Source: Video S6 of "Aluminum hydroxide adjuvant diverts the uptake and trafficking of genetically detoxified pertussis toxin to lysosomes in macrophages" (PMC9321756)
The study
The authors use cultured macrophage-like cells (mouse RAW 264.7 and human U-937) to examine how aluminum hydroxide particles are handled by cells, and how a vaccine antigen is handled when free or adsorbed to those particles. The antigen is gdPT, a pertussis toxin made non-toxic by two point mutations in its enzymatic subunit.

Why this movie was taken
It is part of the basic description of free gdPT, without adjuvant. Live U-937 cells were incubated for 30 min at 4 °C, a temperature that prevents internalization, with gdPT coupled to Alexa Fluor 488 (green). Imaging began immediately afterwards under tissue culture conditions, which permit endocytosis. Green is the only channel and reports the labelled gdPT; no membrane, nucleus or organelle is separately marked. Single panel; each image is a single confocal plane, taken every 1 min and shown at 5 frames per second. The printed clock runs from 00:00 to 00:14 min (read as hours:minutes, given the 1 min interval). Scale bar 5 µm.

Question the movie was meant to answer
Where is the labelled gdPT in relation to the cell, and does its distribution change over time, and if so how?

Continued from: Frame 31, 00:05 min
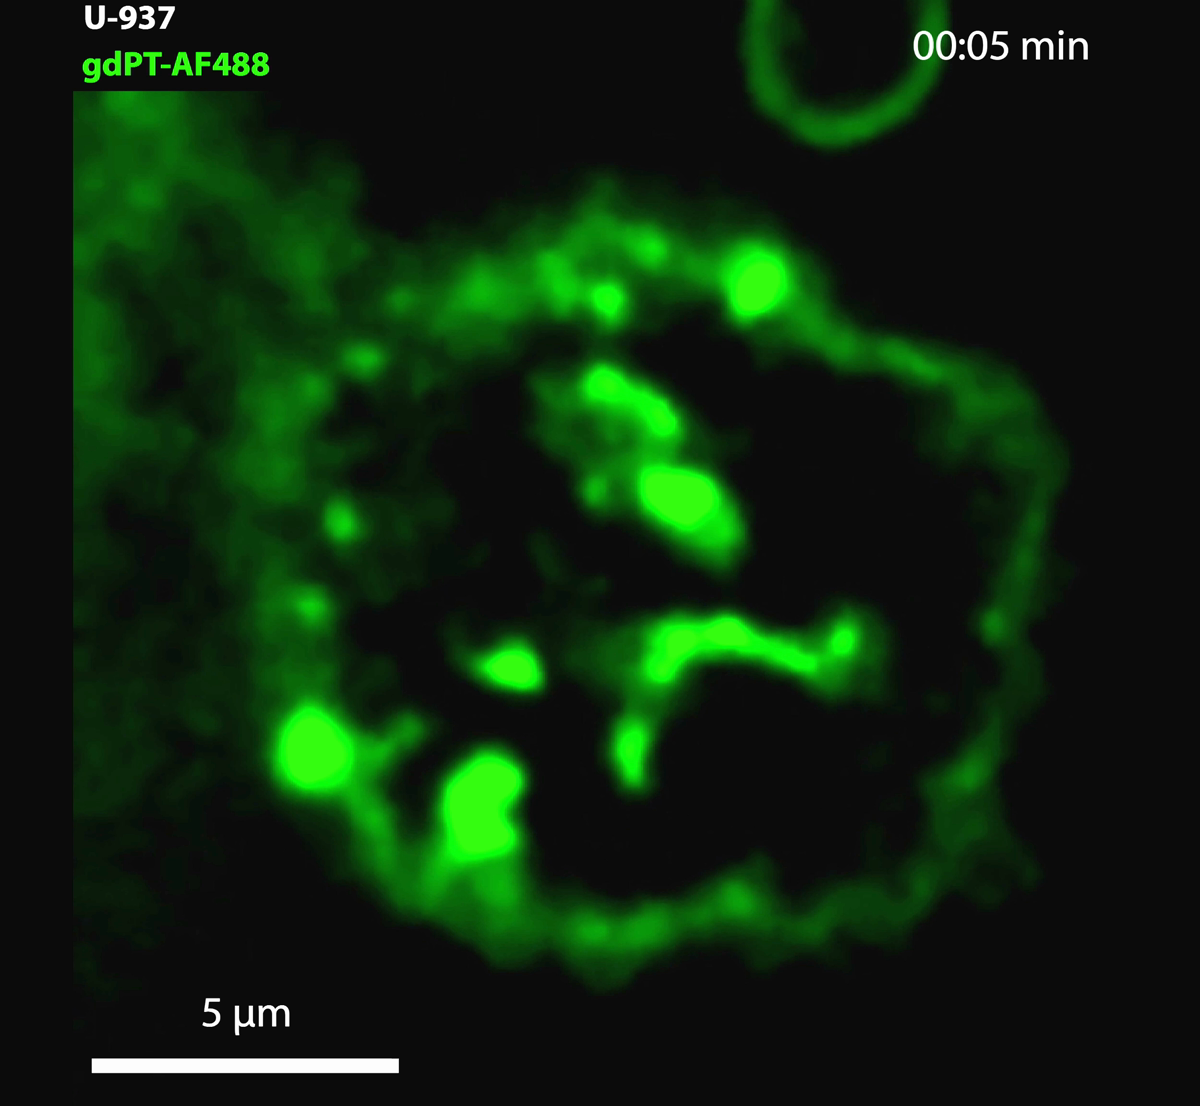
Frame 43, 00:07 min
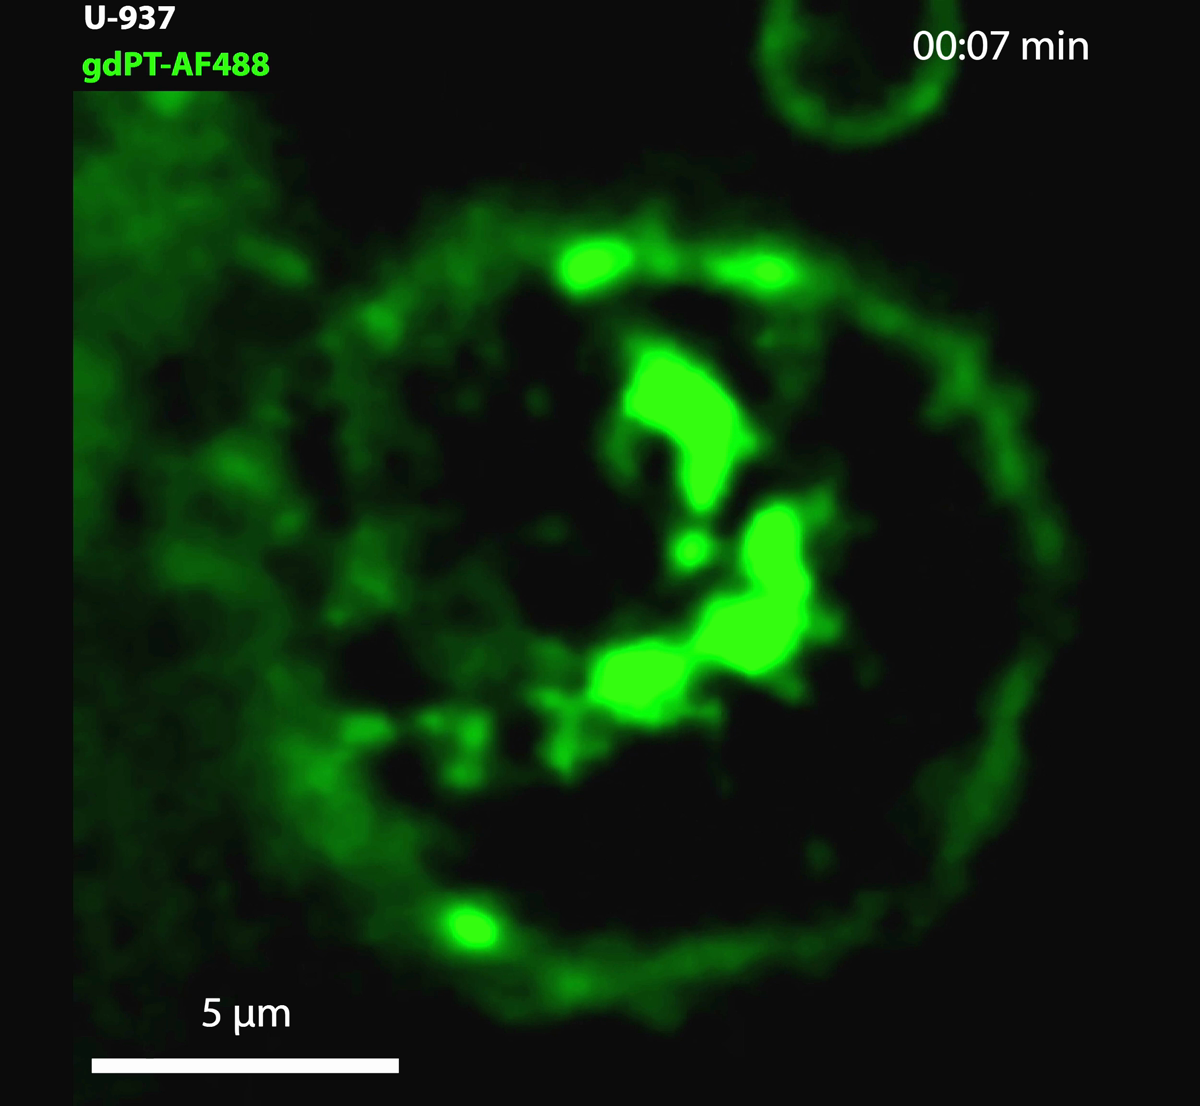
The cell now concentrates gdPT in a few large central compartments, consistent with endosomes gathering and perhaps fusing. The upper body was first replaced by a ring about 1.8 µm wide, with a small dimmer centre and a tail of about 2 µm. At that moment a short bridge joined the ring to the upper rim, so its separation from the surface was not yet complete in this plane. A minute later it was a solid mass nearly 3 µm long, set back from the rim by about 1 µm. The ring suggests antigen held on the limiting membrane of a vacuole, although a cross-cut infolding still open to the surface would look similar. The lower tubule first looked broken into beads, then became a thick, lobed arc over 4 µm long, so it did not simply grow. The mass and the arc now lie less than 1 µm apart with a small bead between them, and smaller gdPT-rich pieces trail from the arc toward the neighbour.

Of two large knots near the lower rim, one vanished and the remaining one lay against the rim and then shrank, so neither visibly travelled inward; another knot appeared at the upper rim. Transfer from the surface is therefore plausible but untraced, and a plane shift could contribute. The arc may follow an indented nucleus; Golgi arrival cannot be judged without a marker. The surface still carries gdPT.

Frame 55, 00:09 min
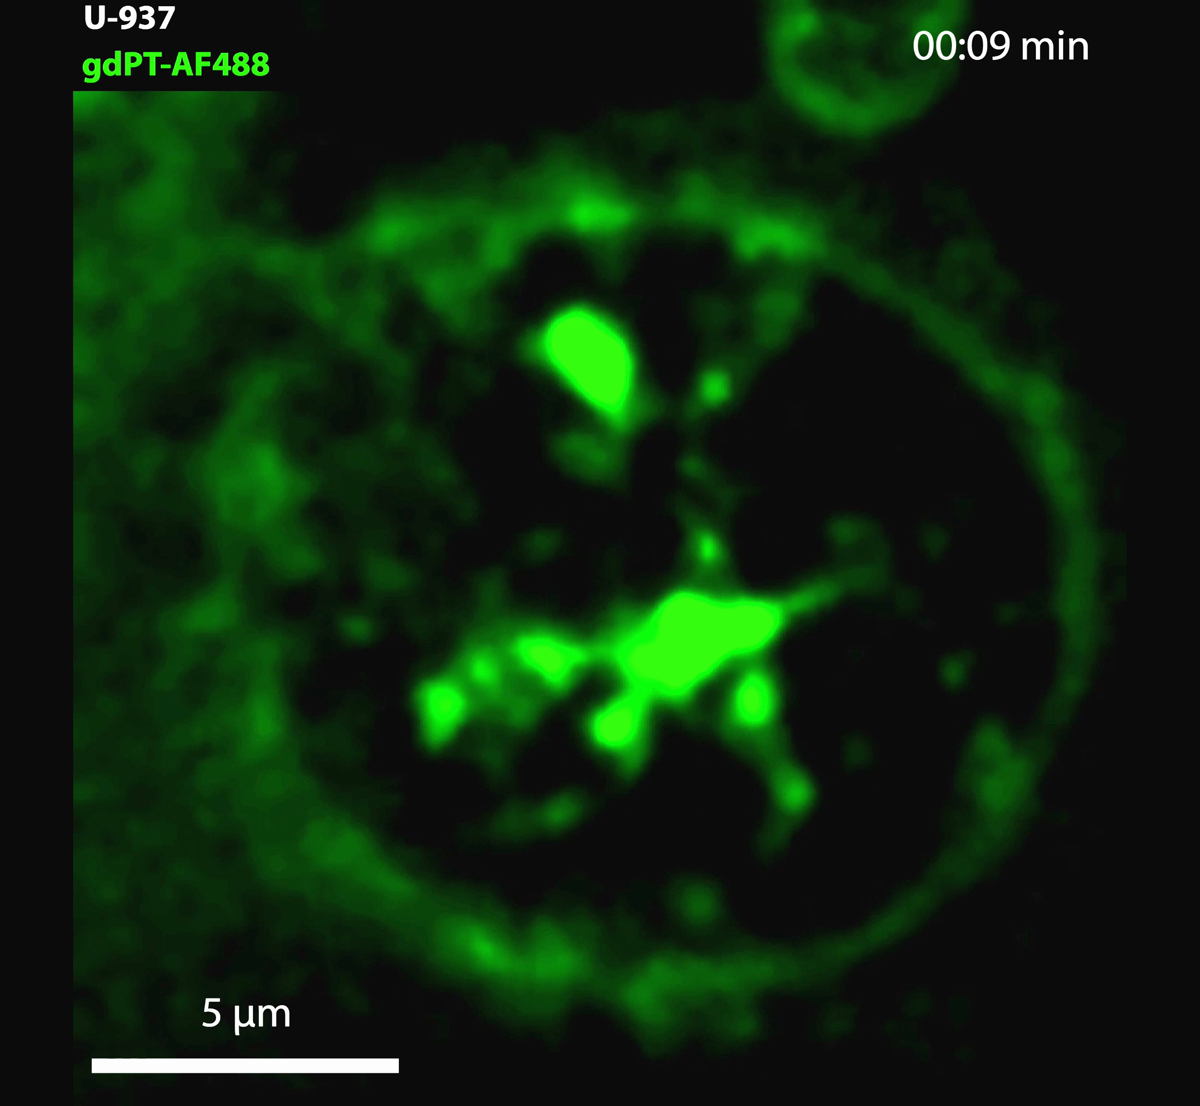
The cell now organises its internal gdPT as a central hub with branches, which fits endosomes fusing and then sorting cargo into tubules and vesicles. The lobed arc first contracted into a compact mass. A minute later that mass, still nearly 3 µm long, carried a thin process toward the free side, while rounded bodies clustered on its other sides and a beaded chain reached toward the neighbour. The centre could be the microtubule-organising region, where endosomes gather in other cells; recycling, delivery toward lysosomes or retrograde transport to the Golgi could all begin there, but no marker tells them apart.

The upper compartment shortened from about 3 to 2 µm and moved away: its gap from the hub widened from less than 1 µm to nearly 3 µm, with only faint spots and a small bead left between. Compartments that had almost met therefore parted, so closeness alone does not lead to fusion. The upper surface knots dimmed first, then the lower one, without visible inward travel. Faint spots also dot the free-side interior, so an unlabelled nucleus may not fill that area in this plane. The ring-like outline outside the cell also changed, so a focus shift may contribute. gdPT still outlines the surface.

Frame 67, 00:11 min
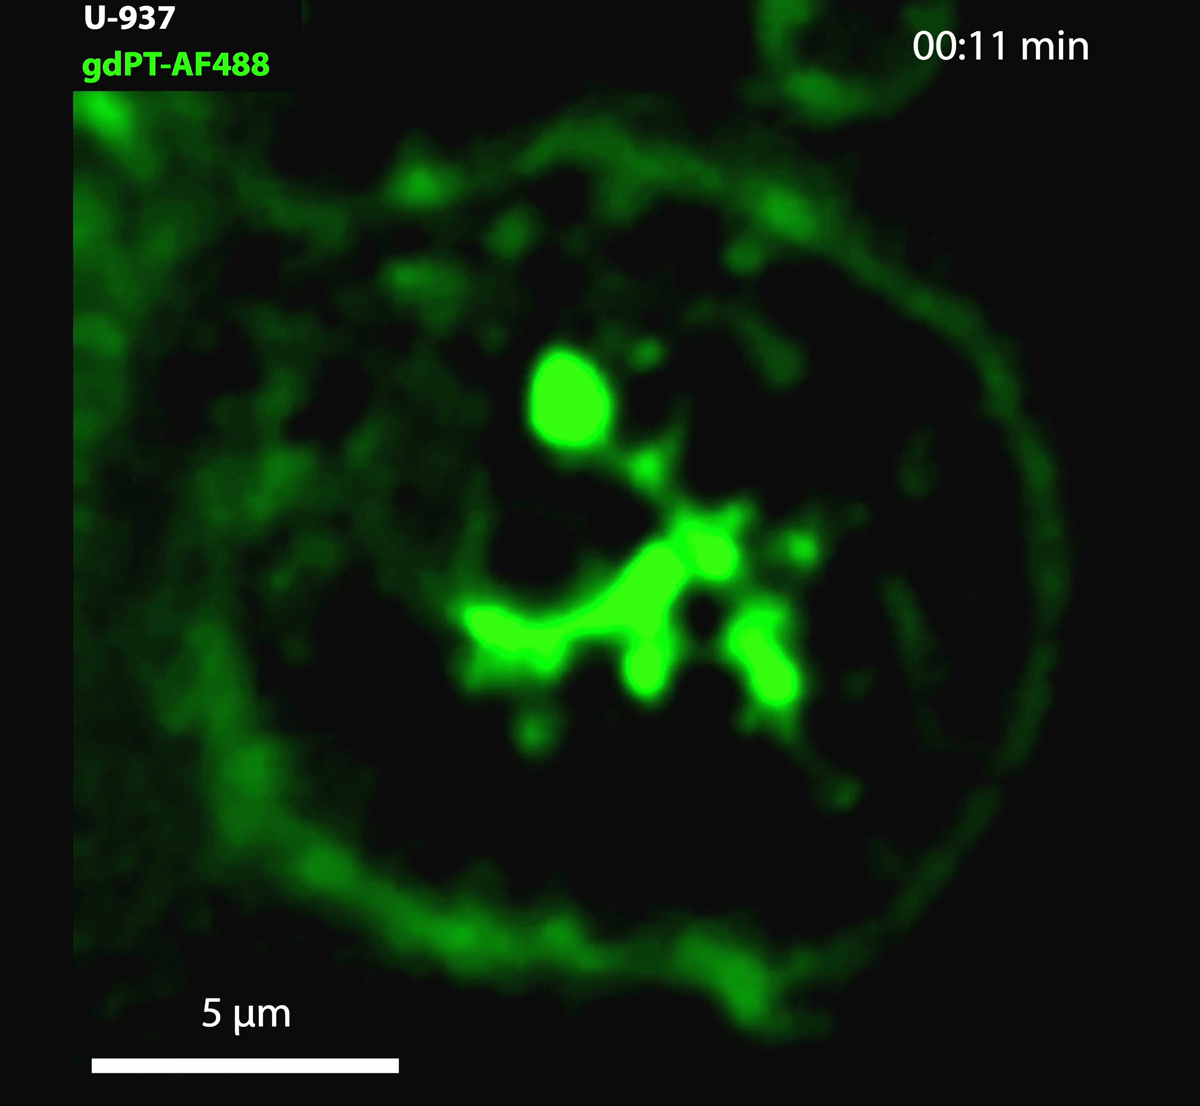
The cell is drawing its gdPT into one branched central complex, as expected for endosomes that gather, tether and exchange membrane. The beaded chain toward the neighbour and the rounded bodies beside the hub first merged with it into a lobed mass. A minute later this became a continuous band of over 4 µm with short arms, while a body of nearly 2 µm on the free side had almost separated. Joining and partial splitting within two minutes suggest a dynamic network, though tilt could also connect or cut branches in this plane.

The upper compartment has rounded up and come back toward the hub: their gap fell from nearly 3 to about 1.5 µm within the first minute and then held. A dim bridge spanned it first, and a brighter bead sits in it now, possibly a vesicle or tubule between them. Several discrete spots lie between the hub and the free-side rim, perhaps small endosomes moving either way. A Golgi ribbon could look similar to the complex, but in CHO cells native pertussis toxin was found in early endosomes at 60 min and in the trans-Golgi at 120 min (PMC6519169), so endosomes are likelier. Dim spots beneath the upper rim may be newer endosomes; surface gdPT persists.

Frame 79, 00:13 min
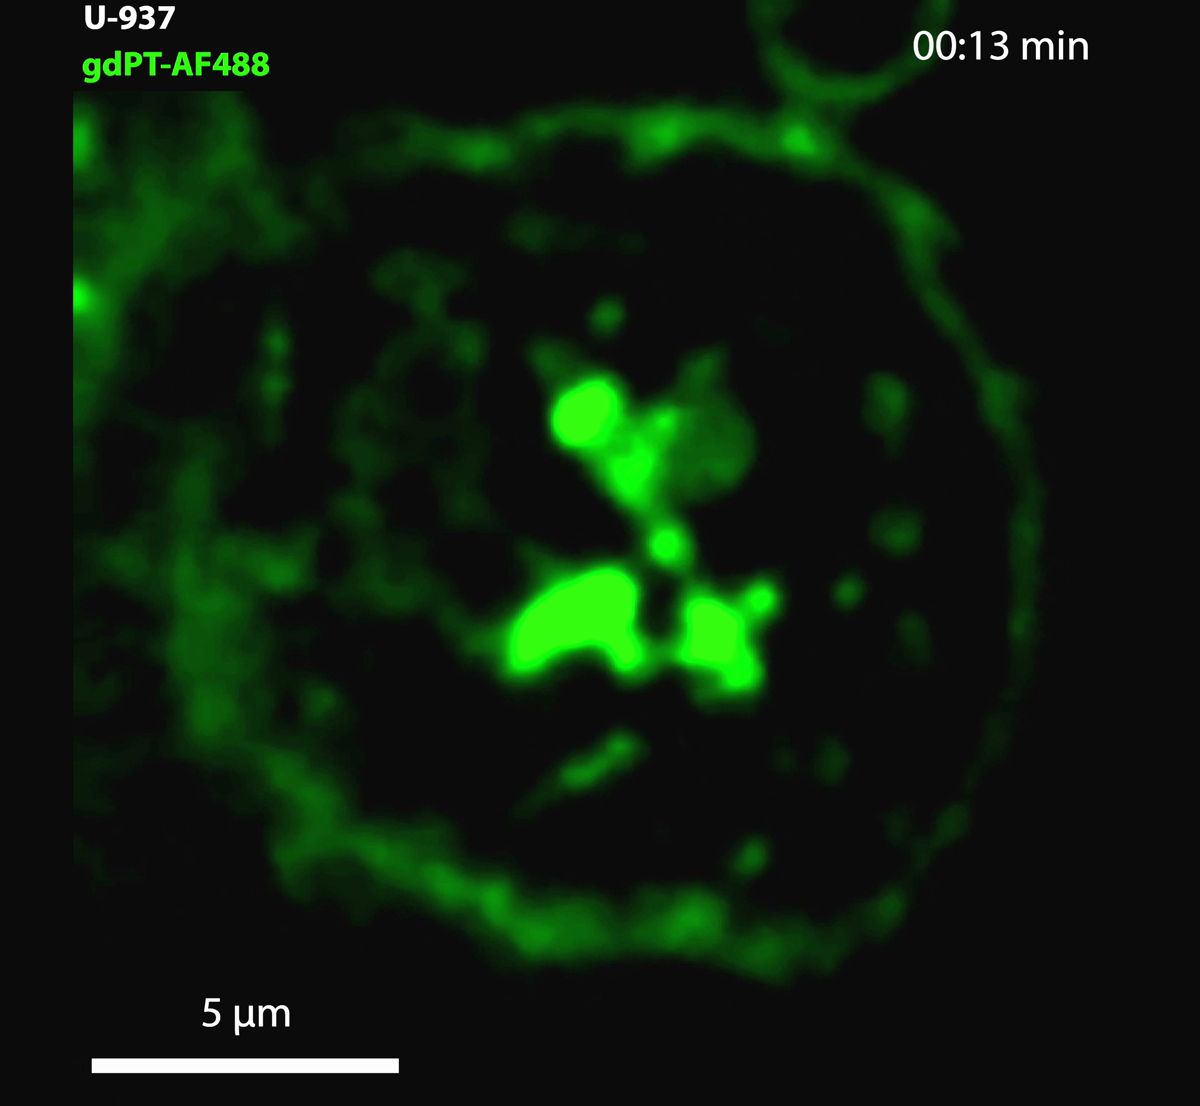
The cell keeps remodelling its central gdPT compartments, splitting and rejoining them rather than building one lasting structure. The band first broke into a compact lobed mass and a rod of nearly 2 µm, which pointed along a dim bridge to the upper compartment. A minute later the rod had given way to a small bead in line with a wedge on that compartment, while antigen on the free side formed a body of nearly 2 µm, still weakly joined to the central mass. This weakens my reading of a single fused complex; endosomes that touch, exchange membrane and part fit better, though tilt could still make or break links.

A dimmer, rounded body about 1.5 µm wide now abuts the upper chain: perhaps an endosome with dilute antigen, or one partly out of focus. On the neighbour side, the surface first curled into a loop around an unlabelled space about 1 µm wide, which was gone a minute later; this could be a membrane fold or a large vacuole forming at the surface, but no closed vesicle was followed inward. Between there and the hub, faint gdPT outlines several round unlabelled spaces, probably vacuoles. A separate rod toward the lower rim and more spots on the free side could be incoming endosomes or outgoing carriers; their direction is untraced. gdPT still lines the surface, so uptake remains incomplete.

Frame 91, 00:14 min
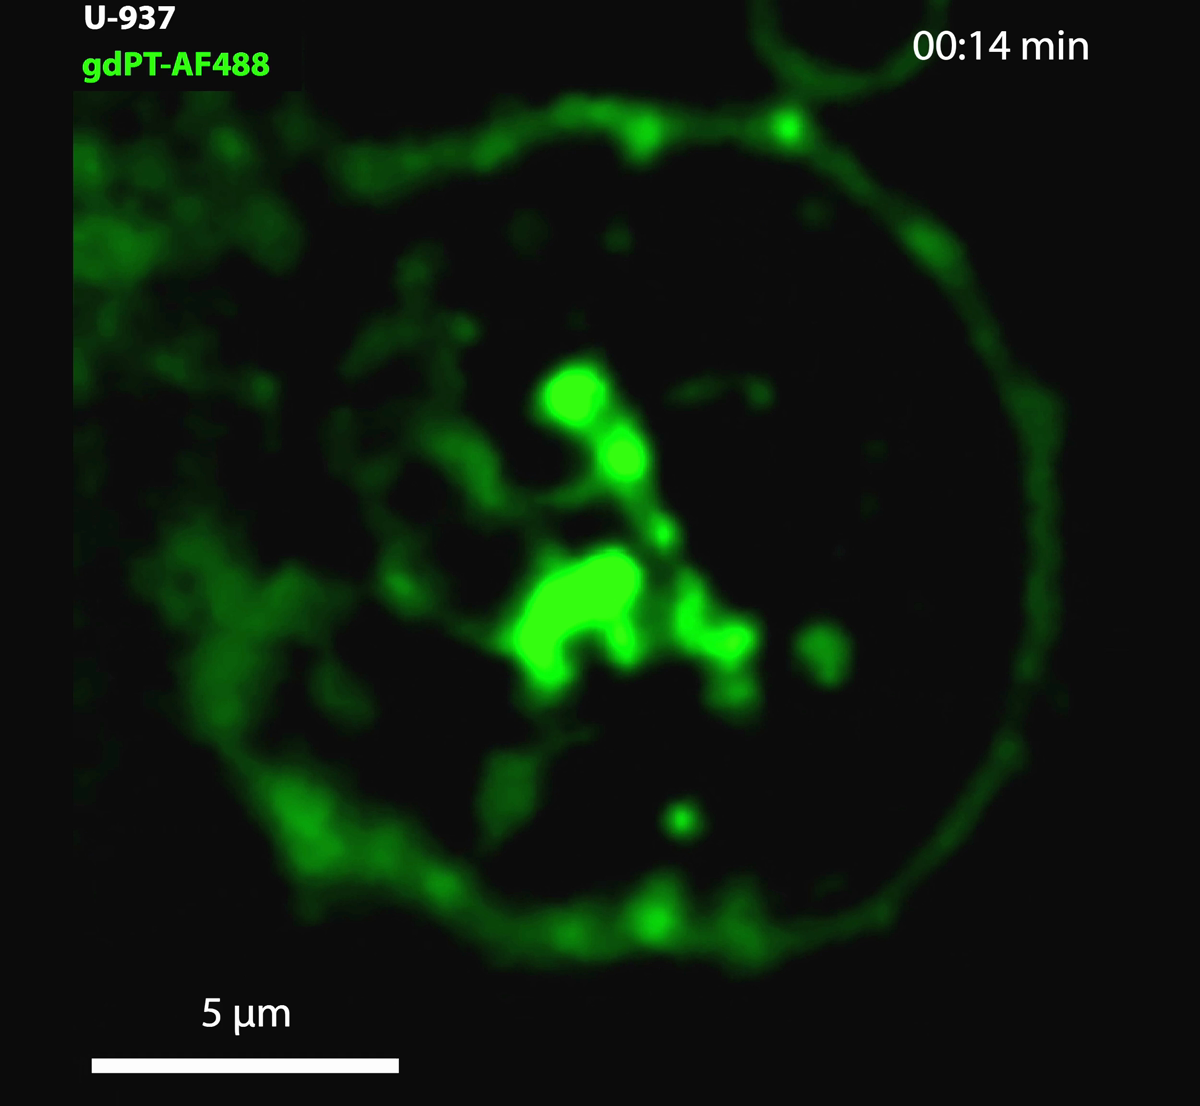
The cell ends the movie with gdPT in two main pools, at the surface and in a central endosome-like network that is still being remodelled. The large central mass persists with two short prongs, while the upper compartment has become two rounded bodies joined by a narrow, beaded strand leading toward the free-side body. That body has thinned into a bent chain about 2 µm long, as tubulating or separating endosomes would. Toward the neighbour, a dim curved tubule now has a faint bridge to the upper chain.

The dim body beside that chain has vanished, and most free-side spots have given way to one body about 0.9 µm wide; fusion is possible, but loss from this plane explains both equally well. A dim, broader body has replaced the rod toward the lower rim. Also near the lower rim, a spot more than twice as bright as the previous one lies about 1.3 µm to its side, but no deeper: both are about 0.9 µm inside the membrane. It may be the same vesicle moving along the surface or another one, and gives no evidence of inward travel.

Overall, gdPT goes from mainly peripheral to strongly central within 14 minutes. The final rim is thin and crisp and the cell's outline at least as large as at the start, so this plane no longer merely grazes the surface, which supports uptake despite the earlier plane shift. The persistent rim shows uptake is incomplete; Golgi or lysosomal arrival remains untested.

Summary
U-937 cells bind gdPT at their surface, probably through sialylated glycoconjugates, and warming lets endocytosis resume. At 00:00 gdPT forms a thick, patchy coat around a nearly empty interior. From 00:01 to 00:03 the cell gathers it into inward buds and compact bodies about 1 µm across, at least one of which looks largely, though not provably, detached, while the free-side membrane dims. Between 00:03 and 00:04 gdPT strands appear deep inside, but the whole outline changes at once and a blurred body outside the cell sharpens into a ring-like outline, so a roll or focus shift probably exposed some antigen already internalized. At 00:05 the cell holds a branched tubule with no visible link to the surface and a second large body close to the upper rim, which still shows a bridge to it at 00:06 and stands clear by 00:07. From 00:07 to 00:11 a few large central compartments approach, part and approach again, forming a branched complex over 4 µm long, as expected for endosomes that gather and exchange membrane. From 00:11 to 00:14 the complex splits and reconnects without settling into one structure. A thinner, dimmer rim of gdPT persists throughout.

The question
GdPT is first confined almost entirely to the cell's periphery (00:00), then partly gathered into bodies at and just beneath it (00:03), and finally concentrated in central compartments while a weaker surface pool remains (00:05, 00:11, 00:14). In the central 7 µm of the cell, bright gdPT covers nothing up to 00:03, about 17% at 00:04 and 38% at 00:06, then stays at 32 to 40%. Most of the change seen in this plane therefore falls within three minutes, followed by rearrangement rather than further spread. The movie strongly supports endocytosis, because the central pool persists for about ten minutes, and in the last minutes it does so inside a crisp rim and a cell outline as large as at the start. The free-side rim falls from saturation to about a third of the display range between 00:02 and 00:04, then only to a fifth over the next ten minutes, so steady bleaching alone cannot explain the early loss. How gdPT moves is only partly answered: no single body can be followed from membrane to centre, and the plane shift near 00:04 obscures the onset and rate. One cell in one plane, without organelle markers, cannot identify the compartments or measure the internalized fraction.

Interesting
First, the central compartments repeatedly approach, branch and part: the upper one lies under 1 µm from the lower at 00:07, nearly 3 µm away at 00:09 and about 1.5 µm away at 00:10. This could be endosomes touching and sorting gdPT into tubules near the microtubule-organising centre. In CHO cells native toxin was found in early endosomes at 60 min and in the trans-Golgi at 120 min (PMC6519169), and most internalized toxin is thought to end in lysosomes (PMC6723225). I am moderately confident of remodelling, less so of fusion. Fast volumetric imaging with EEA1 or Rab5, Rab11, LAMP1, Golgi and microtubule markers, with and without nocodazole, would test this.

Second, the surface coat gathers into knots and micrometre-sized buds before deep antigen is seen (00:00 to 00:03). Multivalent gdPT might cluster its receptors and promote its own uptake. The clustering is clear, its cause a guess. Comparing gdPT with a monovalent ligand or sialidase-treated cells, and blocking dynamin or macropinocytosis, would separate the routes.

Third, a surface pool remains at 00:14. It could be slowly internalized receptors, recycled antigen or fresh binding if free gdPT was left in the medium. Persistence is certain, its source unknown. Quenching surface Alexa Fluor 488 with an antibody, then following its return after washout, would distinguish these.

